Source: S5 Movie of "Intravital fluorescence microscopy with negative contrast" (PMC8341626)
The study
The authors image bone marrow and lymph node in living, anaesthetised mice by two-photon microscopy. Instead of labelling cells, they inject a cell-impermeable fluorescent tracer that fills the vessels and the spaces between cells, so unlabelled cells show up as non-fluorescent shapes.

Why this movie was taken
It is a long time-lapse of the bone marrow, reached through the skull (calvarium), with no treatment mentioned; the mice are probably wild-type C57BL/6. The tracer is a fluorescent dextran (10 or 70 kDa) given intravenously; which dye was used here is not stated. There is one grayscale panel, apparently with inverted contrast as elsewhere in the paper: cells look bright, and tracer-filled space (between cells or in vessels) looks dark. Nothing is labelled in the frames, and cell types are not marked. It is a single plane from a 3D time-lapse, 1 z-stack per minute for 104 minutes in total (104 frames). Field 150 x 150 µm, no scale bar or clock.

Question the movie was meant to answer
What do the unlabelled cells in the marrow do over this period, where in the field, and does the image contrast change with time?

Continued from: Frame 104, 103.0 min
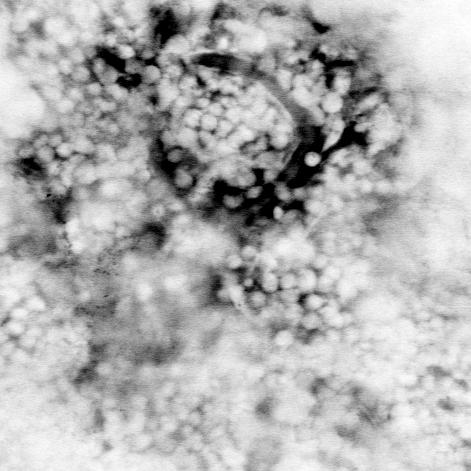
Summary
Calvarial marrow combines packed blood-forming cells with thin-walled sinusoids that exchange cells and solutes with blood. Dextran traces plasma and intercellular fluid, so cells appear by excluding it. At 0 min, tracer-rich channels, probably sinusoids, surround a marrow island and join below it. Over 103 min their contents turn over repeatedly. Rounded cells crowd the junction at 47–49 min, the downward link recovers by 55–56 min, and cells crowd it again at 63–64 min. Plasma and cell-rich blood then swap places around the island. A smooth stream between tracer-rich margins occupies the right-hand branch at 95–99 min, and a round cell comes free in it at 101–103 min. Intermittent, unevenly divided flow probably explains the turnover. Most parenchymal cells stay packed. Island cells typically shift about 0.4 µm per minute in the first 48 min and nearly 0.6 µm after 72 min, while cells to the island's left stay at 0.3–0.4 µm. A clear depth shift across the field is limited to about one minute, at 72 min, with a smaller one at 61 min, so most other changes are local.

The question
Partly answered. Cells change most within the channels: at the junction, along the island's lower-left edge and in the lower sinusoid. Cells in the island and the cluster beside the lower vessel stay packed, with local rearrangement that increases in the second half. One small cell in the lower-left channel can be followed from 16 to 49 min; it covers about 11 µm in short moves with pauses while plasma turns over around it, which fits crawling on endothelium. Two possible passages, beside the cluster (78–82 min) and from a side channel on the right (98–103 min), are not proven crossings. One plane per minute cannot follow flowing cells, and cell types are unmarked. Contrast changes by place. The main plasma spaces around the island stay strong, but the most tracer-rich area roughly halves in the first 25 min, as the band along the island's upper-left edge and the left-hand seams pale, then holds. Cell outlines fade on the left and become clearer along the right margin and lower right. Slow tilting, tracer spread or cell filling could cause this; it is not general clearance.

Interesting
1. Plasma and cells repeatedly exchange places between connected branches; at 49 min blood cells in the lower sinusoid become partly resolved for a single frame. This could mean brief stalls with uneven haematocrit, perhaps from cells lodging at the junction. Turnover is highly likely; the mechanism is moderately likely. Test with labelled red cells, fast line scans and deeper stacks.

2. Beside the cluster, a thin curved wall opens locally at 76 min, a cell sits in the gap at 80–81 min, and a rounded body lies on the blood side at 82 min. On the right, a body blocks a narrow channel at 100 min and a round cell about 5 µm wide is free in plasma by 103 min. Either could be a cell entering the blood, or a folded wall and a blood cell squeezing through a branch. Local events are likely; crossing is speculative. Test with endothelial and leukocyte reporters in fast 3D imaging.

3. Rounded cells at the island's upper-left border and just outside its right wall keep nearly the same places through the movie, while nearby plasma spaces change. They could be resident or adherent cells. Stable positions are fairly secure, identity is not. Alignment across the field stays within a fraction of a micrometre sideways. Test with macrophage, stromal and haematopoietic reporters.

